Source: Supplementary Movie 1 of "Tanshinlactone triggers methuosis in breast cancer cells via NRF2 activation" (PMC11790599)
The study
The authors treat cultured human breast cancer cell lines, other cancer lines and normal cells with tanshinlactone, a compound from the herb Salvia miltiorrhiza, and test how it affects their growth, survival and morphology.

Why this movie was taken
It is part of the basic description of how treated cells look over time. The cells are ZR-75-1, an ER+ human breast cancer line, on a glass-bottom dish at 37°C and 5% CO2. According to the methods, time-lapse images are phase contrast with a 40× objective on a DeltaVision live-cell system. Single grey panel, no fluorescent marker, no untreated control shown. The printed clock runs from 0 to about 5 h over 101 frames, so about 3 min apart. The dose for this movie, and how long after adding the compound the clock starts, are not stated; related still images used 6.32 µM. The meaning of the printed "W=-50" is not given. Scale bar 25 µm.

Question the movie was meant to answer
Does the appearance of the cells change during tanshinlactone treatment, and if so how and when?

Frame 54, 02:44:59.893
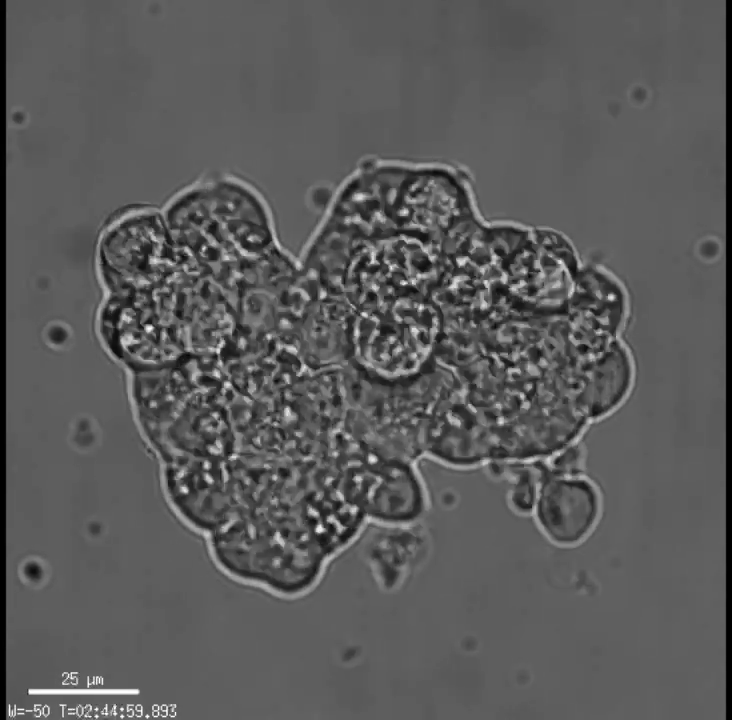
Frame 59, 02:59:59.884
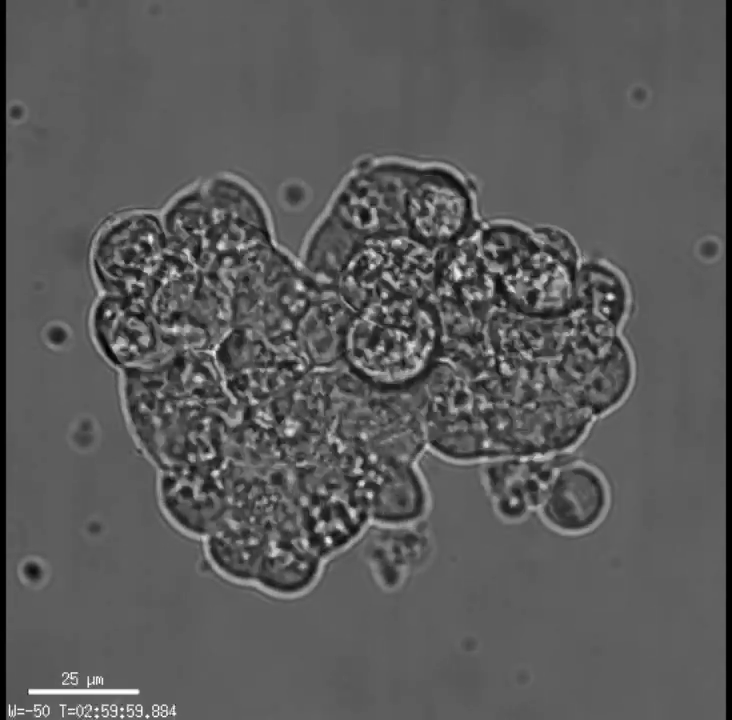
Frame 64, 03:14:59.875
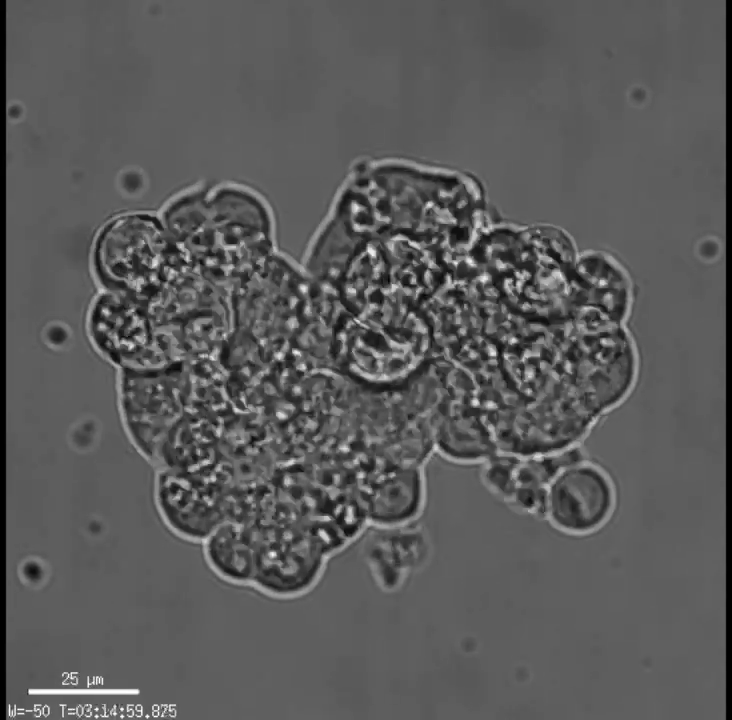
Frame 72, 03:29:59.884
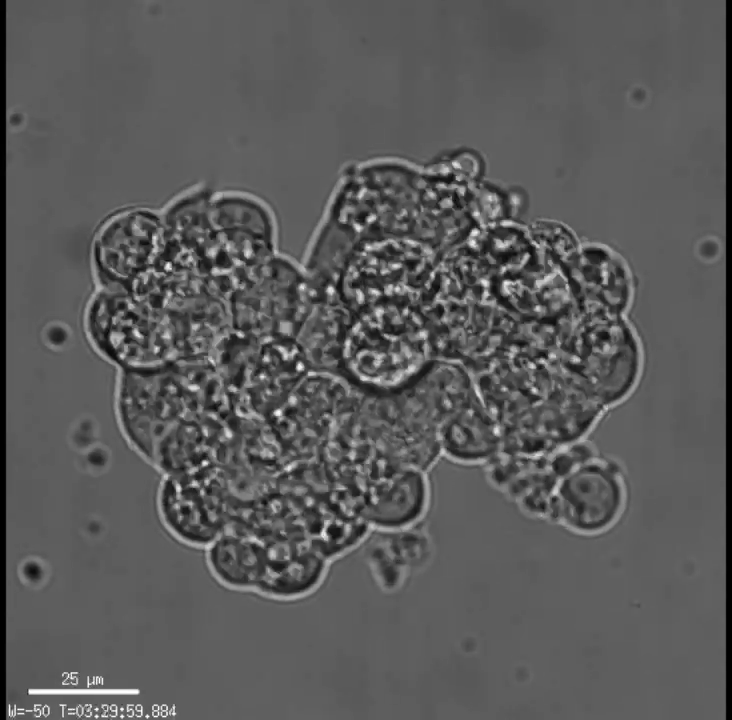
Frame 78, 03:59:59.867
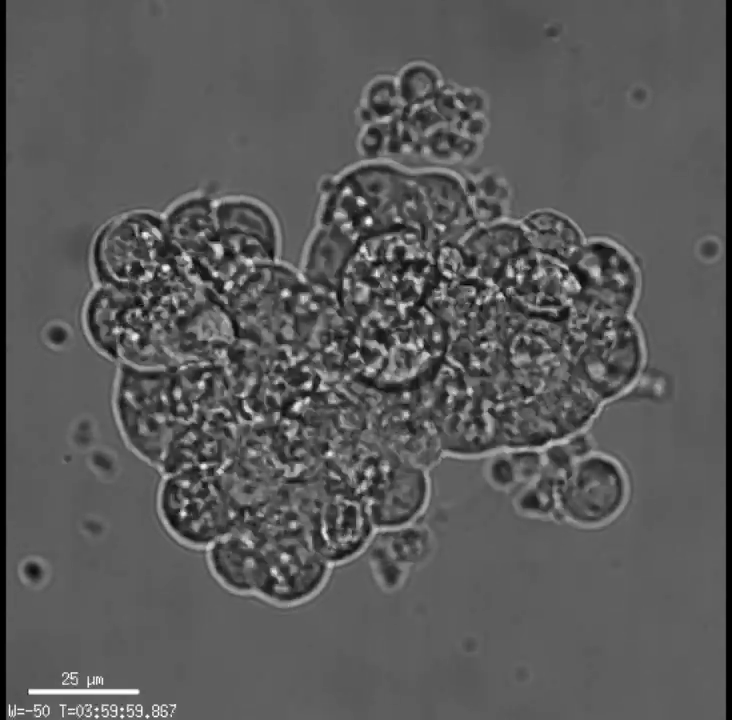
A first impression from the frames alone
The first island cell to lose its border appears to be one of the least vesiculated. Seen: from about 2 h 45 min to 3 h 45 min the cytoplasm below the mid-island pair stays fine-grained and even while most surrounding cells carry coarse vesicles. The bay margin of this same area breaks by 3 h 45 min and turns frothy, with a thin-walled bubble by 4 h 15 min. Inference: if this is one cell, lysis does not simply follow maximal vacuolization in that cell; vesicle swelling might be a buffer for water or ions, or a separate branch of the response. Alternatively the even texture is already the first stage of dilution, an emptied cell, or a thin part of the cell. This matters because the stated story is vacuolization followed by rupture.

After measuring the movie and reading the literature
First edge to break had few vacuoles
In one drug-treated clump of breast cancer cells, the first of three stretches of outer edge to break for good bordered an area that never filled with vacuoles as its neighbours did, but the movie cannot show that this area was one whole cell.

Two tests this claim needs cannot be run: there is no membrane label to show that the smooth patch is one cell, and no dye to show lysis. A third, whether texture predicts edge loss around the island, came out empty: rho 0.08 over 49 overlapping edge segments, with 6 of 9 low-texture attached segments keeping their edge. That score misses the bay itself, so the break there rests on direct viewing.

What is seen is narrower than the first reader's title. A patch below the mid-island granular pair ranks in the lowest 0-2% of island texture from 165 to 210 min by four measures and nine positions, and to 225 min in a box free of the granular body's rim. It did not become smooth; it kept its starting texture while the island's median rose by about half. That argues against an emptied or diluted cell, and steady sharpness argues against focus. The bay edge beside it is continuous at 210 min, beaded at 225, broken at 240 and ghosted by 255. With 21 real images 15 min apart, nothing finer can be said.

Of three lasting losses of the adherent edge, the bay is first, then the knob, then the bottom lobe. Only the bay clearly follows very low texture; the knob is mixed and the bottom lobe moderately low. Before all three, a rounded vesicle-rich body came apart at 195-210 min and its vesicles lay outside the island by 225. So it is not plainly the first cell to go.

My preferred reading is a thin or vacuole-poor part of a cell (about 55%). The patch is cell-sized with a sharp right border, but grades leftwards into coarse vesicles with no membrane. Smooth zones are common along this edge, and the paper's 16 h still has packed vacuoles inside a smooth rim. A vacuole-poor cell that broke first is possible (about 25%). The idea of vesicles as a buffer is untested.

The paper says vacuoles fill the cell and rupture it and, in the passages read, gives no per-cell load or order. EIPA and BafA1 rescue colonies only partly, while ML385 restores cell number far more. That vacuoles and death can be separated is known from two compounds that vacuolate equally while only one kills. What is left as new is a single event in a single island without a control; a membrane label and death dye at 1 min intervals would decide.

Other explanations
1. A vacuole-poor whole cell that broke first: about 25%. For: size, right border, 0-2% texture to 225 min. Against: left border unseen, 1 of 3 losses, a vesicle-rich body came apart earlier, no relation along the edge.
2. Smooth patch and broken edge belong to different cells, such as a thin wedge between lobes: about 13%. For: the edge is only about 25 px long at 210 min; with a rim-free box the patch is still smooth at 225 (SD 17) when the edge is already beaded, changing to 25 only at 240. Against: both change within one 15 min interval of each other.
3. Already diluted or emptied cell: about 4%. Against: texture flat from 0 min.
4. Focus or shading from the granular body alone: about 3%. Against: island sharpness steady at 5.3-5.5 from 105 to 270 min; rim-free box agrees.
5. Vesicles as a water or ion buffer: untested; no volume, ion or membrane signal. Later loss in vesicle-rich neighbours fits chance, contact or edge geometry as well.

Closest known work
Nearest: PMC6335761 (opened by passages). MOMIPP and its analogue MOPIPP vacuolate glioblastoma cells indistinguishably at 4 h, but only MOMIPP kills; JNK inhibition promotes survival even in extensively vacuolated cells. Same: vacuole load does not by itself set death. Different: it compares compounds and shows vacuoles without death. Left as new: rupture of an edge beside a vacuole-poor area, seen once.
PMC3118192 (opened by passages): MIPP time-lapse; vacuoles fill the cell, ATP falls, membrane fails. No per-cell order in passages read.
PMC8261248 (opened by passages): review; vesicle swelling and cell swelling rupture the membrane. No such observation in passages read.
PMC11790599 (source, opened).
Seen only as search abstracts: PMC9267113, PMC6347595, PMC6162756, PMC12736009. Searches in checks gave nothing on vacuole-poor cells rupturing first.

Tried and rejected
Edge-wide test of texture against halo loss: no relation (rho 0.08, p 0.60, n = 49); it finds the knob and bottom lobe but misses the bay, so it is no proof of absence. Clearing of vesicles before the break: rejected, texture never high. Focus: rejected. Box and metric choice: rejected. My earlier argument that the patch coarsens exactly as the edge breaks (SD 21 to 27 at 225 min) is withdrawn: the granular body's rim had entered the box; the rim-free box reads 17 at 225 and 25 at 240. Halo kymograph: sectors near the bay are dim from early on, so it cannot rank it. Drift test gave exact zeros, probably locked to the fixed frame edge; not used. Mean grey as a sign of dilution: 4-11 levels below background throughout, uninformative.

